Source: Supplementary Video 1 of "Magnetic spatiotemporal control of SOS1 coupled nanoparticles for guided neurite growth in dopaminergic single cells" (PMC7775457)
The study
The authors express HaloTag fusion proteins of RAS-pathway components in cultured cells, inject magnetic nanoparticles into the cytoplasm, and apply a magnetic tip. Particles can carry the HaloTag ligand, which binds the HaloTag covalently, or lack it.

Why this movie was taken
It belongs to the control experiment with particles lacking the ligand. Living SH-SY5Y cells (human neuroblastoma line) were transfected with HT-SOS1cat-Clover, the catalytic domain of the RAS activator SOS1 fused to HaloTag and the green fluorescent protein Clover. Particles were microinjected, and a magnetic tip on a micromanipulator was brought close to the cells during the recording. Single panel: green is Clover, so it reports the fusion protein; the particles' own fluorescence is in a separate movie and not shown here. Fluorescence microscopy, 60x water objective. Printed clock from 0 s to 8 min 30 s, apparently one image about every 10 s. Scale bar 20 µm.

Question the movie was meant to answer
When the injected particles lack the HaloTag ligand, how is the Clover-tagged protein distributed in the cells over time as the magnetic tip is applied?

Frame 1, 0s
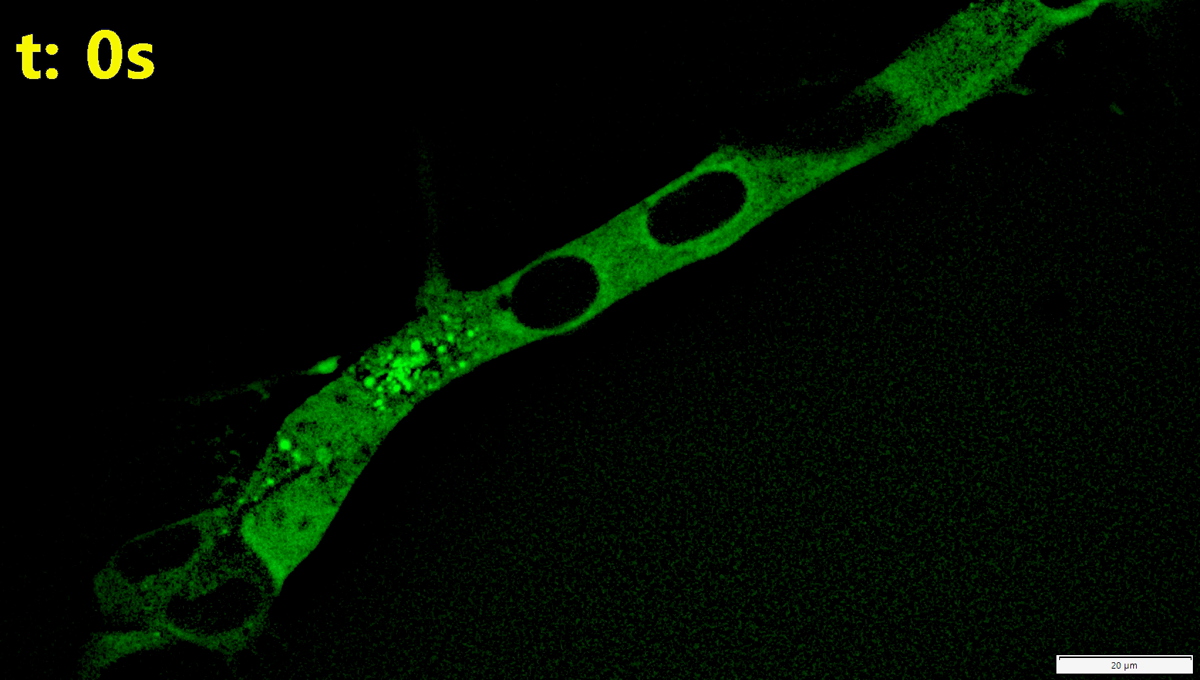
SOS1 switches on RAS by helping it exchange GDP for GTP. RAS sits on membranes, so where SOS1 is matters: in cells, receptor signalling normally recruits it to the plasma membrane through adaptors such as Grb2. The catalytic fragment used here lacks the adaptor-binding tail, so it should be mostly cytosolic until something relocates it. A magnetic particle carrying HaloTag ligand could do that. These particles lack the ligand, so if the coupling is specific, the magnet should move particles but leave HT-SOS1cat-Clover behind.

At the start, the neuroblastoma cells lie end to end in a chain, and the fusion protein fills their cytoplasm fairly evenly without visibly lining the cell edge. The cells differ in their nuclei. Two oval nuclei in mid-chain exclude the protein, as expected for a fusion of probably over 100 kDa, and so do those of the dimmer cells at one end. Two other nuclei, between the puncta and those dimmer cells, hold about as much protein as the cytoplasm, with dark spots that are probably nucleoli; the particles' own recording leaves the same two ovals empty. Slow leakage through nuclear pores (even proteins near 200 kDa can cross in time [PMC9437005]), a cleaved fragment or entry during mitosis could explain this. The mid-chain nuclei share one continuous-looking stretch, either a binucleate cell or two tightly apposed cells.

A cluster of bright puncta lies between a protein-filled and a protein-free nucleus. These are probably overexpressed protein in aggregates or endolysosomal compartments; the particles are not enriched in them at this time.

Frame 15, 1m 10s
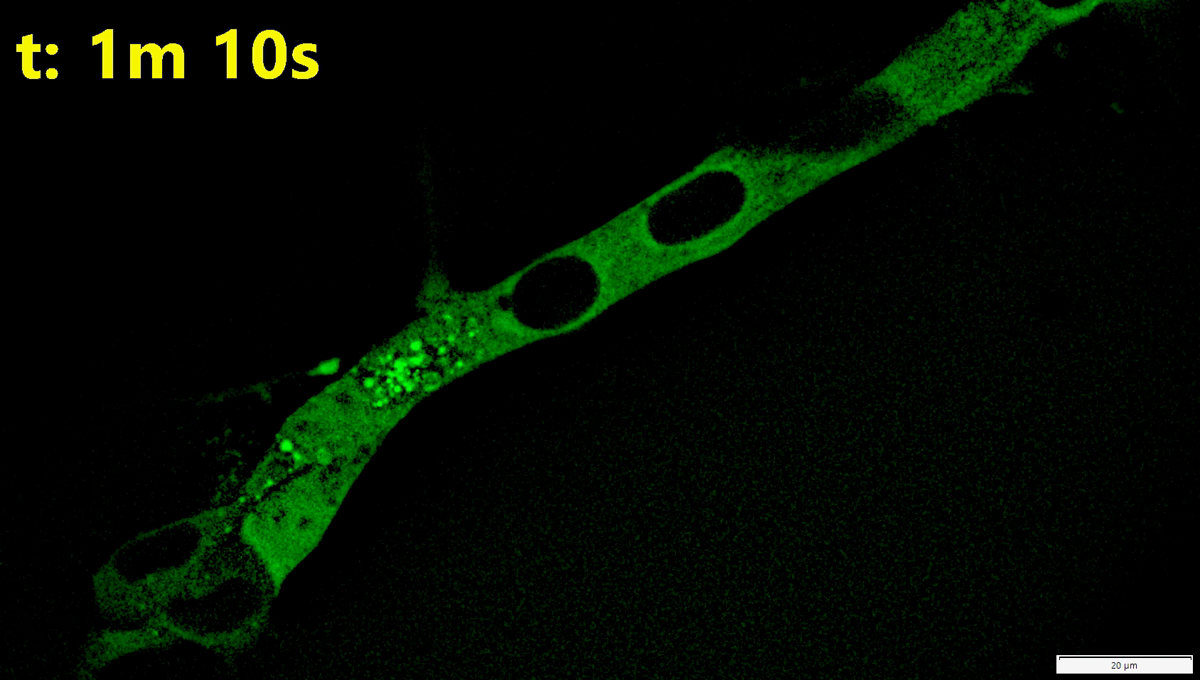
HT-SOS1cat-Clover keeps its distribution through this first minute: the cytoplasm stays evenly filled, the mid-chain nuclei stay dark, and no flank of the chain gains protein. That already tests the coupling. In the particles' own recording of these cells, particles start to move toward the cell-free flank at about 40 s, and by 1 min 10 s they are roughly twice as concentrated there as on the opposite flank of the two-nucleus stretch. The magnet is therefore probably already acting from outside the field, where the background haze has just darkened at the far corner. The fusion protein does not follow the particles, although a soluble protein of this size should diffuse across a cell in seconds and would have had time to be captured.

The puncta shift by about their own width at most while the cluster stays in place. Such jostling fits crowded vesicles or aggregates in living cytoplasm better than magnetic pulling. At least one body at the cluster's edge, about 2.5 µm across, is ring-like from the start, which slightly favours vesicular compartments over solid aggregates. The thin side process dims a little, probably from focus or bleaching rather than retraction.

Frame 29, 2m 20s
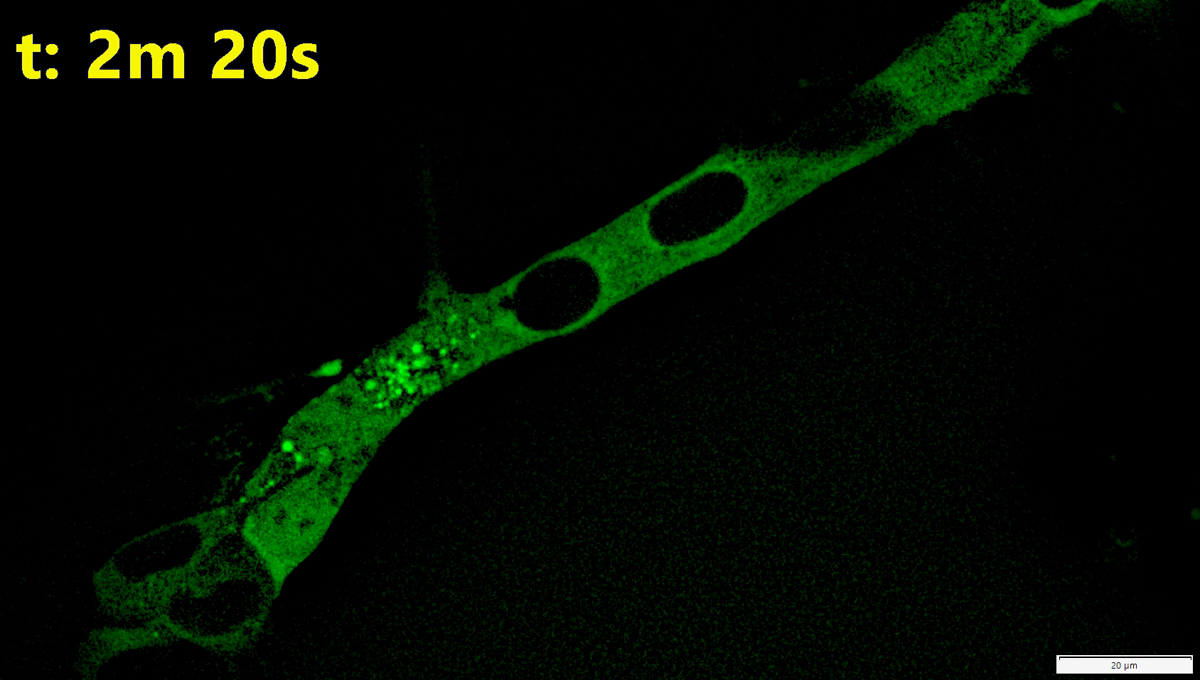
HT-SOS1cat-Clover stays spread through the cytoplasm as the magnetic tip probably enters the field. Between 1 min 40 s and 1 min 50 s, the haze on the cell-free side, opposite the thin side process, darkens abruptly, and specks appear there by about 2 min 10 s. The particles' own recording shows them packed along the facing flank of the two-nucleus stretch, about three times denser than on the far flank. The fusion protein's own balance between these flanks does not change. That is what one would expect if the HaloTag has nothing to grip on these particles. The mid-chain nuclei stay dark, while the two protein-filled nuclei stay filled.

The cells do respond slightly: as the tip arrives, the mid-chain shifts about 0.3 µm toward it, both edges together, while the cells at the two ends do not. Particles pulling on the membrane or cytoplasm could do this, so force probably reaches the cell without dragging the fusion protein. The puncta move with this shift and keep rearranging, and particles are still not concentrated in them, so they behave like vesicles or aggregates rather than magnetic cargo. The thin process persists, faint but in place.

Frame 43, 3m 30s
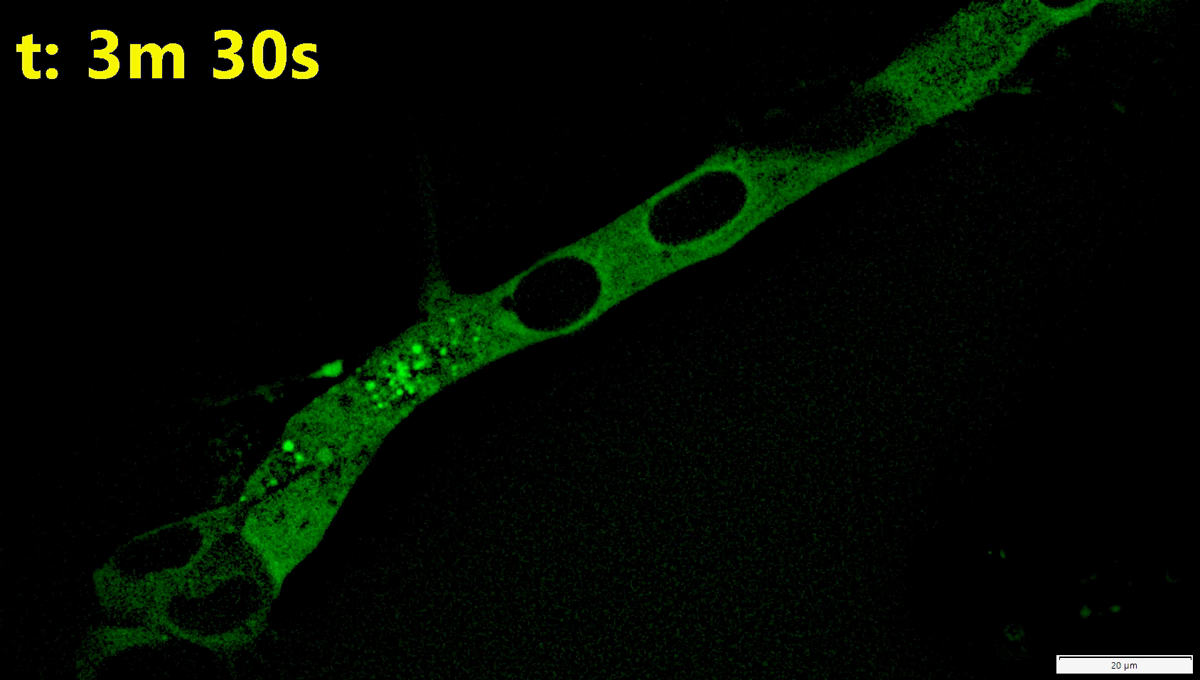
HT-SOS1cat-Clover still behaves as a freely diffusing protein, even as the magnetic tip probably steps further in. Between 2 min 50 s and 3 min, the specks in the cell-free area jump together by about 17 µm, keeping their spacing, while new ones enter behind them and the dark zone in the haze advances. They probably ride on the tip, which shadows the background but is not itself visible here. In the particles' own recording, the particles remain about three times denser on the facing flank of the two-nucleus stretch than on the far one. Yet the fusion protein forms no rim or patch on that flank, the opposite flank is not depleted, and the mid-chain nuclei stay dark. The protein is not magnetic itself, so without ligand to couple it to the particles, the field has no hold on it.

The puncta shuffle only slightly and their cluster keeps its place between the two neighbouring nuclei, so there is still no net pull on it beyond the small shift of the whole cell. The cytoplasm and the protein-filled nuclei dim in parallel, more like bleaching than redistribution, which would brighten one region at another's expense.

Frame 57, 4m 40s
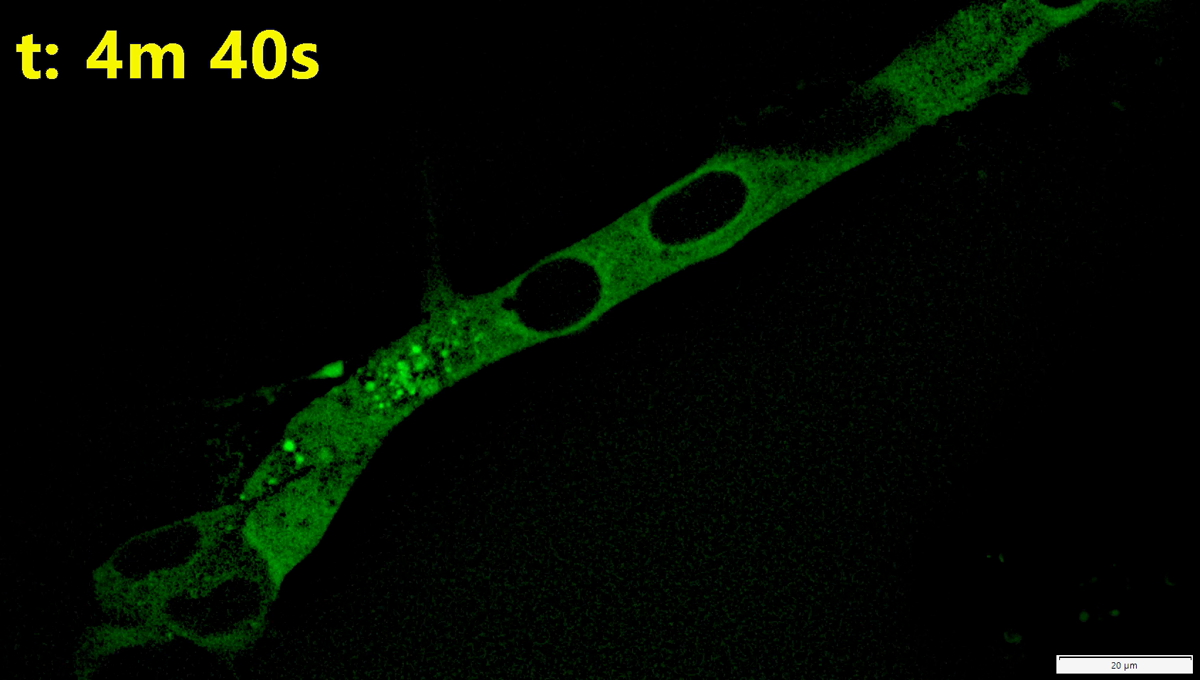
HT-SOS1cat-Clover does not visibly redistribute over this interval: the cytoplasm stays evenly filled, the mid-chain nuclei stay dark and neither flank of the chain gains protein. What this adds is time. The specks in the cell-free area hold their positions and spacing, so the tip they probably ride on is holding still. In the particles' own recording, the particle band along the facing flank of the two-nucleus stretch persists throughout. A soluble protein of this size should cross the chain's roughly 11 µm width in about ten seconds, so slow diffusion is unlikely to be hiding strong binding to that band. Only weak enrichment, below what these images can show, remains possible.

The puncta still shuffle within their cluster without leaving it. In the particles' recording, particles are now thinning out around them, which further separates the puncta from the magnetic cargo. A bright, tapered swelling beside them, with a faint thread trailing from it, nearly holds its place; it is probably a varicosity or the end of a process. The side process fades a little further without visibly retracting, in line with bleaching or a focus change.

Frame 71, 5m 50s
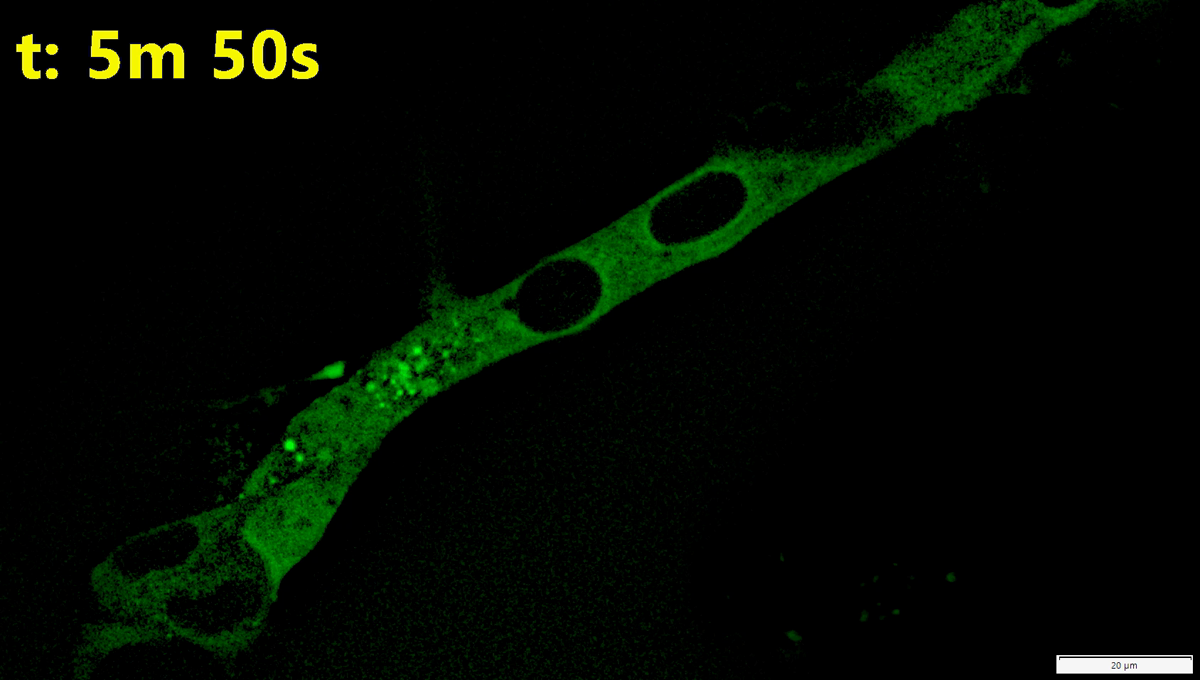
The magnetic tip probably steps closer here, and HT-SOS1cat-Clover does not follow. Between 5 min 30 s and 5 min 40 s, the specks in the cell-free area shift together by about 33 µm, keeping their spacing, and the dark zone advances with them toward the chain, as expected if they ride on the tip.

A closer tip should pull harder on particles inside the cells, because magnetic force rises steeply as distance shrinks. The particles' own recording bears this out: their excess on the facing flank of the two-nucleus stretch begins to climb above its earlier threefold level. Yet that flank gains no rim or patch of fusion protein, the far flank is not depleted, and the mid-chain nuclei stay dark. That fits particles with no ligand to hold the HaloTag, although only about 10 s have passed at the new position.

The puncta only jostle, while particles keep leaving the area around them, which further weakens the idea that they are magnetic cargo. The cells keep their overall outline and thin process, apart from the mid-chain's shift of less than half a micrometre toward the tip.

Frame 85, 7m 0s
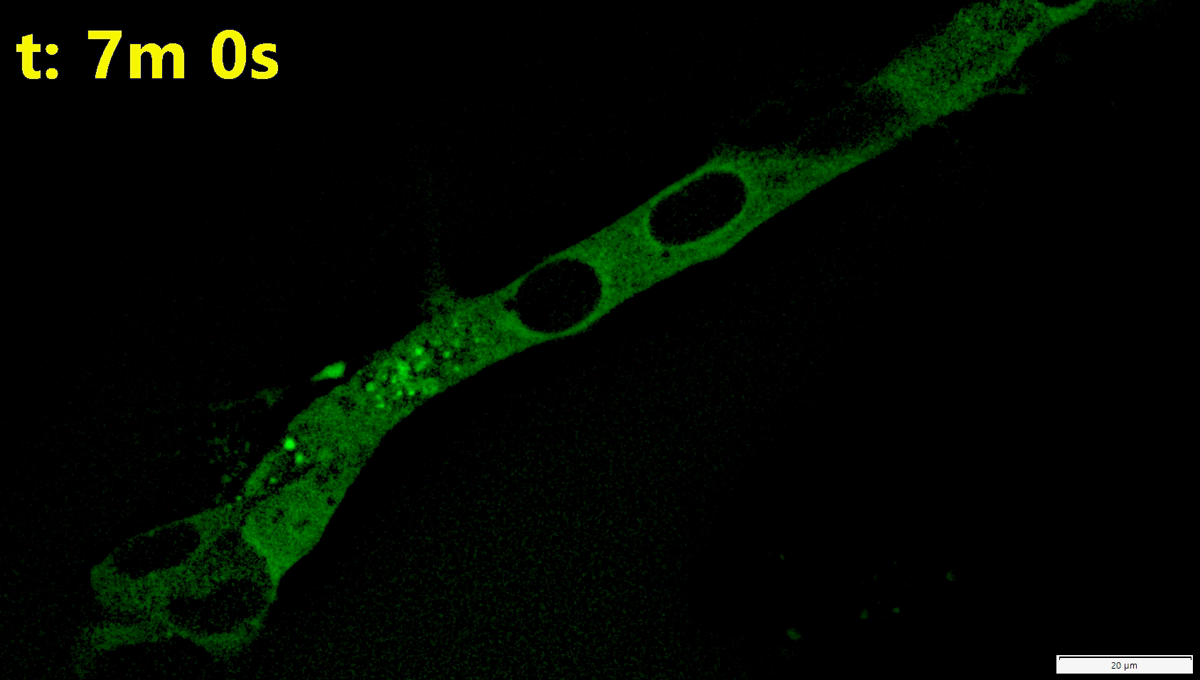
HT-SOS1cat-Clover stays evenly distributed in the cytoplasm, and the test is now at its strongest because the tip has probably held its closer position for over a minute: the specks that seem to ride on it fade but do not move. In the particles' own recording, the particles on the facing flank of the two-nucleus stretch reach four to five times their level on the far flank. That is a large particle shift, so a strongly bound protein should have followed. Yet the facing flank gains no rim or patch of fusion protein, the far flank is not depleted and the mid-chain nuclei stay dark. The simplest reading is that nothing couples the HaloTag to the particles.

With no SOS1 concentrated at one membrane, a local rise in RAS activation would not be expected, though nothing here reports RAS activity. The mid-chain now sits about half a micrometre closer to the tip than at the start, probably because the particles pull on the cell. The puncta shuffle and stay behind as particles leave their surroundings. The slight further dimming of the cells fits bleaching.

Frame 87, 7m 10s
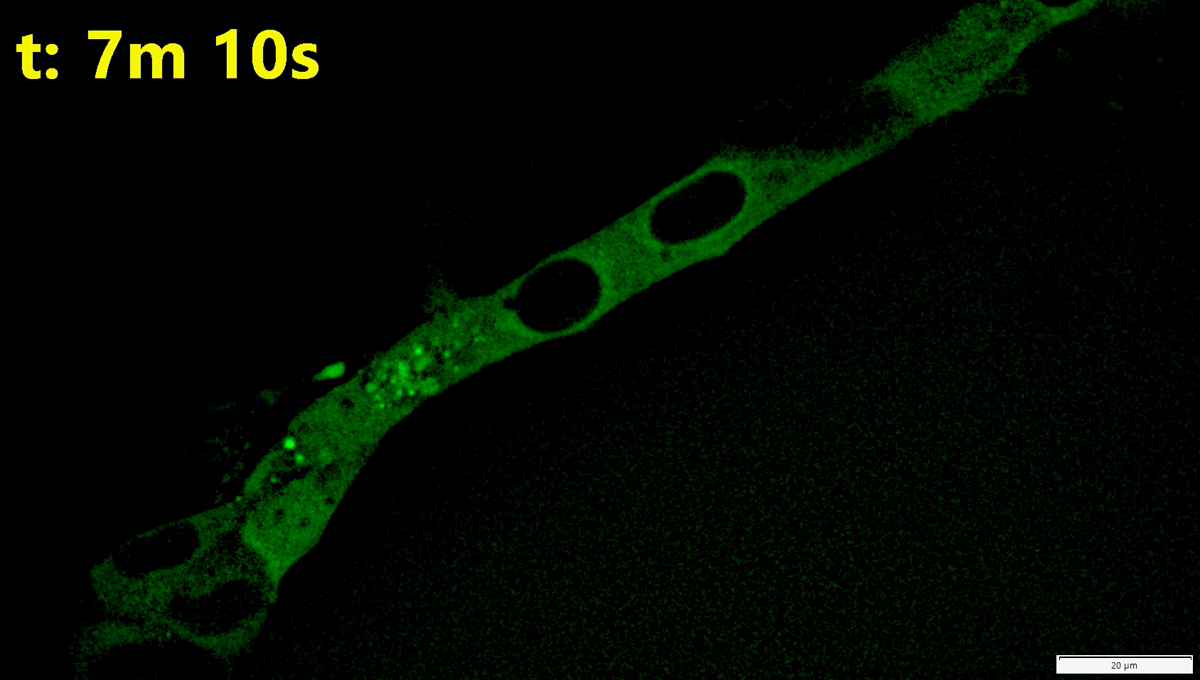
HT-SOS1cat-Clover keeps the same distribution as the magnetic tip probably withdraws: within one 10 s step, the specks that seemed to ride on the tip vanish and the background haze fills the formerly dark zone again. This supports the reading that the tip was shadowing that area.

Removing the magnet is a useful second test, but this interval is too short to complete it. In the particles' own recording, the band on the facing flank of the two-nucleus stretch has barely begun to spread back. The fusion protein was not enriched there beforehand, and neither flank now gains or loses signal relative to the other; the cytoplasm stays evenly filled and the mid-chain nuclei stay dark. The simplest explanation is that the field never had a hold on the protein.

The puncta keep their arrangement and do not recoil away from the former tip position, again arguing against magnetically strained cargo. The side process looks fainter, but so do other dim parts of the cells in the same step, so an imaging or slight focus change is likelier than retraction.

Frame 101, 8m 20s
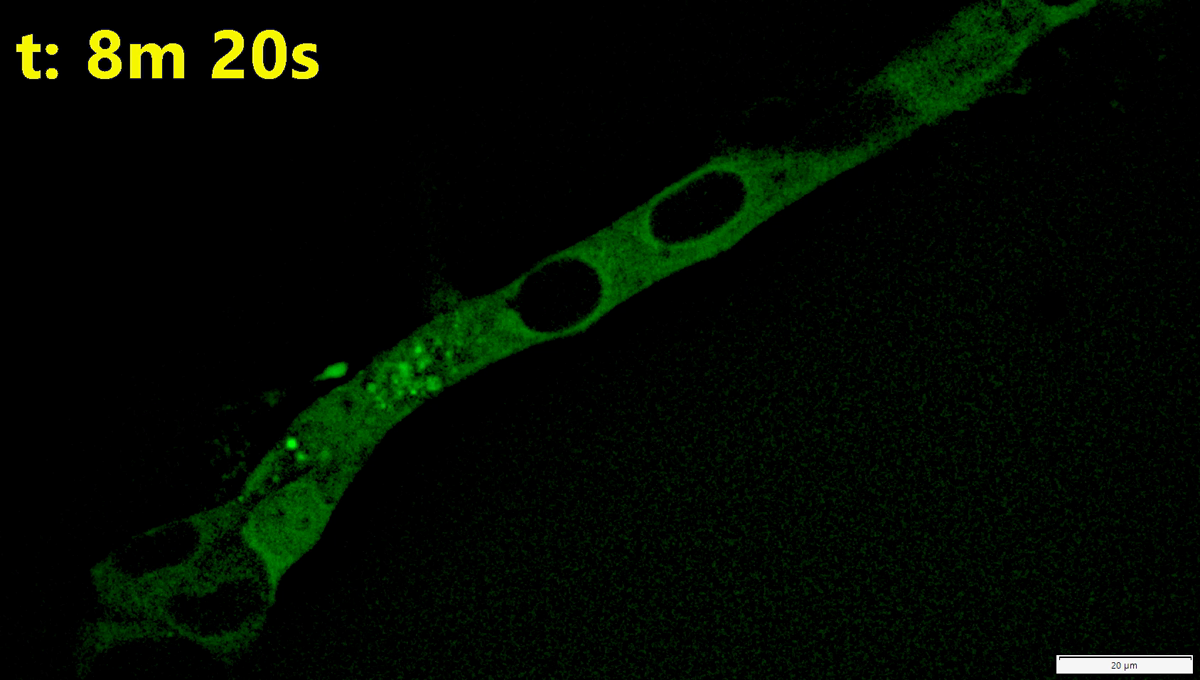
HT-SOS1cat-Clover stays where it was for more than a minute after the tip's probable withdrawal, which completes the second test. In the particles' own recording, the particles do relax: their excess on the facing flank of the two-nucleus stretch falls from about fourfold to almost nothing, so they were held there by the magnet. The fusion protein shows no matching change: neither flank gains or loses signal, the cytoplasm remains evenly filled and the mid-chain nuclei stay dark. Approach, holding and withdrawal thus all leave the protein's distribution unchanged while the particles come and go. That is the expected control result if magnetic relocation needs the ligand-HaloTag bond.

The facing edge of the mid-chain recedes slightly, by little more than a tenth of a micrometre, as if part of the earlier pull were released. The puncta keep rearranging: the body at the cluster's edge that began as a ring is now a bright, filled sphere a little over 2 µm across, either by taking up protein or by turning or moving in focus. The cluster stays between its two neighbouring nuclei. The jostling continues without the magnet, so it is probably ordinary intracellular motion.

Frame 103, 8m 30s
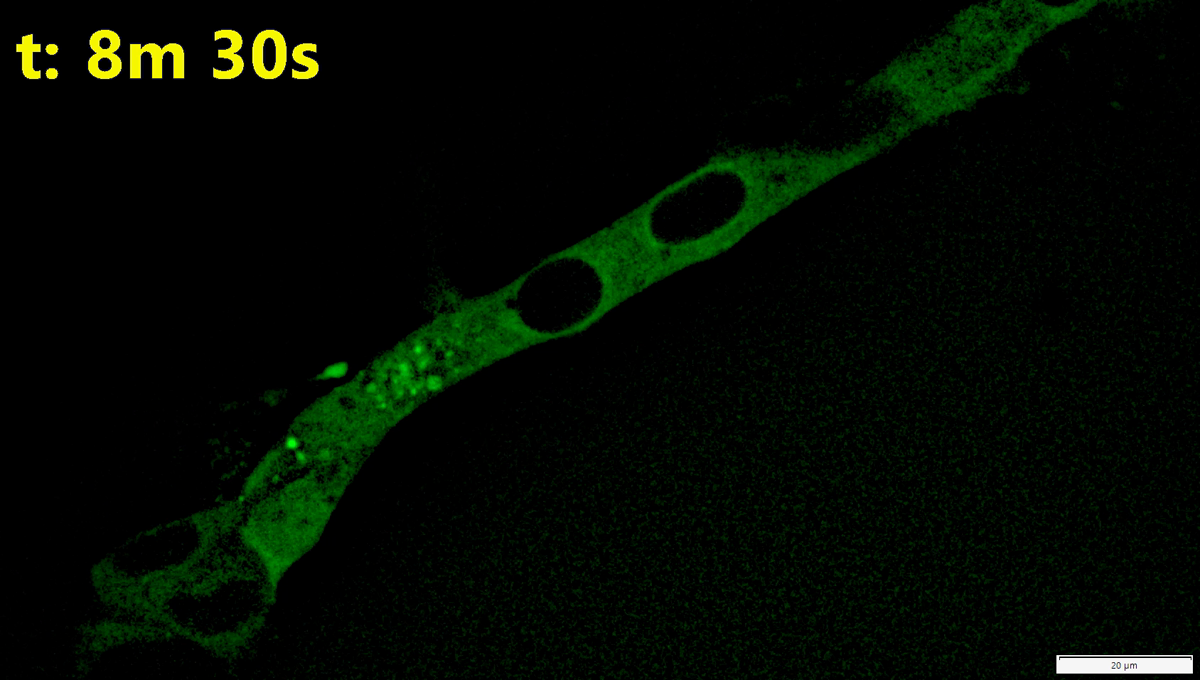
HT-SOS1cat-Clover does not visibly redistribute in this last 10 s: the cytoplasm stays evenly filled, the mid-chain nuclei stay dark and neither flank gains signal. The puncta shift by no more than their usual jostling. The small dark spots nearby are unchanged in kind: one beside the cluster is probably a vacuole or other organelle that excludes the protein, and one in the neighbouring protein-filled nucleus is probably a nucleolus.

Across the whole recording, then, the fusion protein remains diffuse through the tip's probable approach, closer hold and withdrawal. The particles' own recording shows that they gathered on the facing flank of the two-nucleus stretch and spread back over the same period, so the particles responded and the protein did not. The simplest explanation is that, without the ligand, particles cannot capture HaloTag, so magnetic force on them is not passed to SOS1cat. There is no visible non-specific dragging, although weak binding below detection remains possible. RAS activity was not measured here.

